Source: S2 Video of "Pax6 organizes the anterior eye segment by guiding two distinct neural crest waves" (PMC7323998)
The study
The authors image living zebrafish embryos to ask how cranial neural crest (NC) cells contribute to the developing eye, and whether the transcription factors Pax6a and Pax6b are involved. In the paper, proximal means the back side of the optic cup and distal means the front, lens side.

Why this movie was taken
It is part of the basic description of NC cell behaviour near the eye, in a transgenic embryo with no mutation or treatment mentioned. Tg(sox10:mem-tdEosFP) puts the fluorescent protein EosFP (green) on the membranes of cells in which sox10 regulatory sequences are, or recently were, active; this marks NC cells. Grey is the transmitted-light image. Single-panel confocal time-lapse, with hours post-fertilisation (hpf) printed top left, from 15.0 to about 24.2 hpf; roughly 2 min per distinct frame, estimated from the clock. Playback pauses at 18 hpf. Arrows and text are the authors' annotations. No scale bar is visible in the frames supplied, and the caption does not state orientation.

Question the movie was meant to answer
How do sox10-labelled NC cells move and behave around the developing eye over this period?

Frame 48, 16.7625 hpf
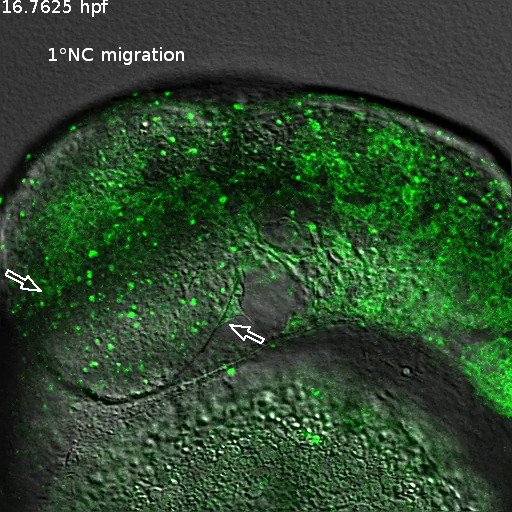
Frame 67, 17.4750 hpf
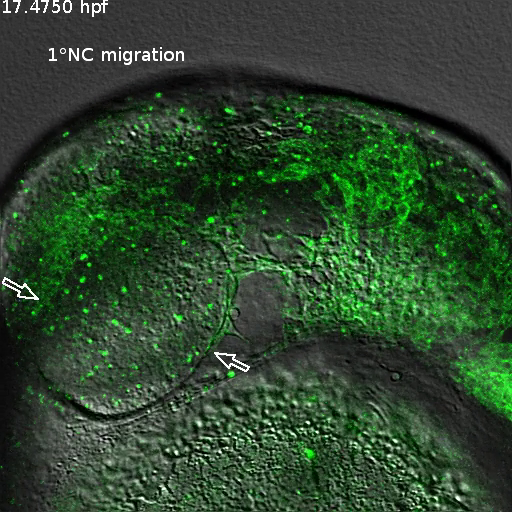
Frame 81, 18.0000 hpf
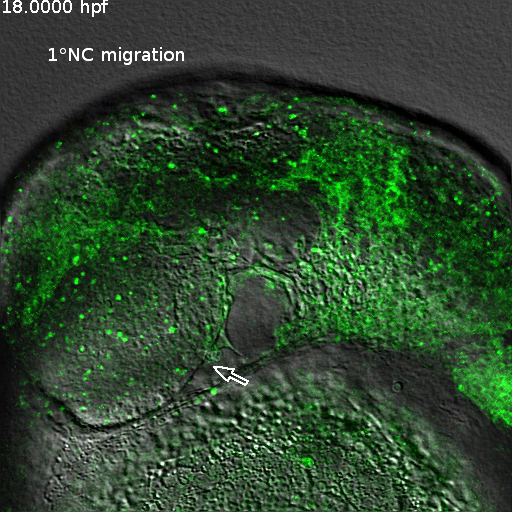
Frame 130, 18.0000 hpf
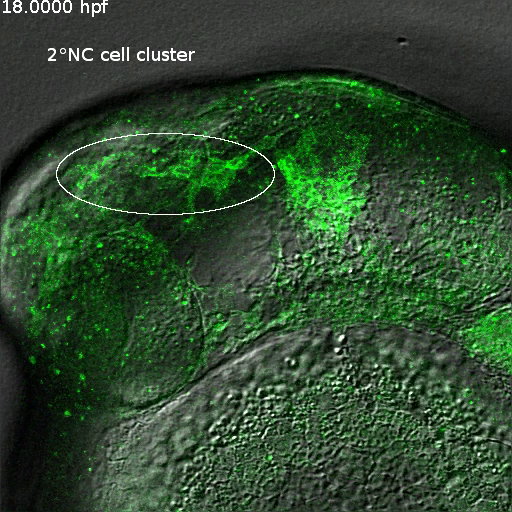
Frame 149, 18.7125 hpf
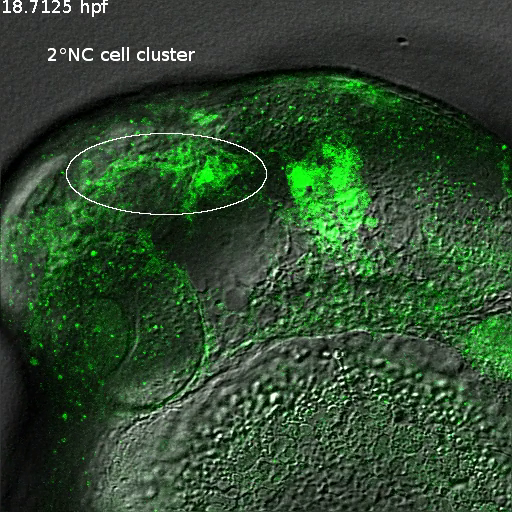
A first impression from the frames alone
The secondary NC cluster may arise by forward extension from the posterior dorsal mesh. Between about 17.2 and 18.0 hpf the dorsal mesh behind the eye sharpens, and thin labelled strands run forward from its front corner over the brain. After the view change a band of interconnected cells lies in about that place, with an arm pointing back to a dense wedge that itself lies about where the mesh was. This suggests that cluster and wedge were one population and that the cluster is a forward outgrowth of it. The notes treat the cluster as newly revealed and give it no source. The dissolve at 18 hpf, possibly to another embryo, prevents direct linkage.

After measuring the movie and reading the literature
Eye-crest cells mostly arrive before the cluster forms
In the two zebrafish recordings that cover the period, the neural crest cells that later cluster above the eye do come from further back, but most of that forward movement is over by about 17 hours, so the strands seen at 17-18 hours are probably not the main way the cluster is built.

What cannot be tested comes first: no movie labels the wedge alone, and S2 is cut at 18 hpf, so no cell can be followed from mesh to cluster in it.

Where does the second group of eye-bound crest cells come from? The first reader saw strands run forward from the mesh behind the eye at 17.2-18 hpf, then a cluster in about that place, and proposed a forward outgrowth.

The strand is real in this one embryo. Its flow (-0.27 +/- 0.13 px/frame) is no faster than the mesh (-0.41) or tissue below (-0.32), though one threshold puts the tip further forward at the end. Frames 81-129 are a cross-dissolve between two recordings. After it a thin arm joins cluster and wedge for a few frames, the gap clears, and the wedge shifts back; a new strand leaves the wedge front at about 20.2-20.8 hpf.

Two of two movies covering both periods place most forward movement earlier. In the authors' tracks (S5) the median stops advancing at about 16 hpf and the front at about 17.15 hpf. In S1 forward flow falls from -1.6 to -1.9 px/frame at 14.3-15.3 hpf to -0.1 to -0.2 at 17.3-18.3. Against this, the S1 right side keeps a small forward flow and its nuclei rise from 51 to 66 between 16.8 and 17.8 hpf before falling to 53; the left side shows no such rise. In S6 two of two patches converted at the cluster site stay nearly in place from 17.6 to 19 hpf; the left one later creeps forward.

So the reader is probably right about a posterior dorsal source and probably wrong about the time. That the cells then condense while first-wave label fades is my inference: neither compaction nor fading was measured. One stream splitting into cluster and wedge is plausible, and a small late transfer is not excluded.

The paper covers most of this. It places the origin medially at 16-17 hpf, plots caudal backward tracks in two embryos (Fig 3C, S4C) and draws two second-wave groups at 18 hpf (Fig 1M). A reviewer raised the shared earlier start. I did not open Fig 2 or S1 Fig. Forward crest movement dorsal to the eye is also described in PMC3601810. What is left is small: the measured slowing, the strand and the bridge.

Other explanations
(a) Cluster mainly built by forward outgrowth of the posterior mesh at 17.2-18 hpf: about 10%. For: strand, T=60 tip position, bridge at frames 130-133, S1 right-side residual flow and count rise. Against: no excess strand flow, near-arrest in S1 and S5, 2 of 2 converted patches near-stationary to 19 hpf. A minor late contribution is not excluded.
(b) Cluster and wedge are parts of one sox10 stream that separates; compatible with the main claim; about 55%. For: Fig 1M draws two green second-wave groups at 18 hpf, Fig 1K1 shows both retaining white/green, sox10/Wnt overlap spans both regions in Fig 4A. Against: no lineage trace from the wedge; 0 tests.
(c) Cluster cells leave the neural tube directly above the eye with no earlier forward movement, as main source: about 10%. For: authors place the origin medially at di/mesencephalon at 16-17 hpf. Against: tracks of the selected cells reach further caudally.
(d) Strand is a focus or opacity effect, or unmasking: about 30% contributory. For: tissue shifts 5-13 px, surrounding green dims. Against: membrane outlines persist over 12 or more frames.
(e) The likeness across 18 hpf cannot be used as continuity: the splice is shown.

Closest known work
Nearest: PMC7323998 (source, opened): same early forward dorsal tracks, cluster at 17-18 hpf; what is left is the measured slowing, the strand and the brief bridge. PMC3601810 (opened): sox10:eGFP crest moves anteriorly from dorsal neural tube, dorsal to the eye by 19 hpf, with photoconversion at 14-16 hpf; same route and stage, nasal destination, no cluster in the passages read. PMC7785809 (review, opened): crest from diencephalon and anterior mesencephalon passes dorsal or ventral to the optic cup; same general route. PMC7266958 (not opened; listed): later anterior segment mesenchyme.

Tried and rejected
Template tracking of DIC drift gave low correlations (0.54-0.58), not used; strand tip threshold too unstable for a speed. A joint S1/S6 script returned nothing and was rerun reduced. S9: green nuclei gather above the eye from 18.7 to 21 hpf; viewed, not tracked. S6 green anterior tip retreats from y 26-35 to 72-86 over 17.6-21 hpf; not separated from bleaching, so the fading idea is untested. Compactness of the cluster was not measured. An earlier paper on the eye organising crest migration was not found.

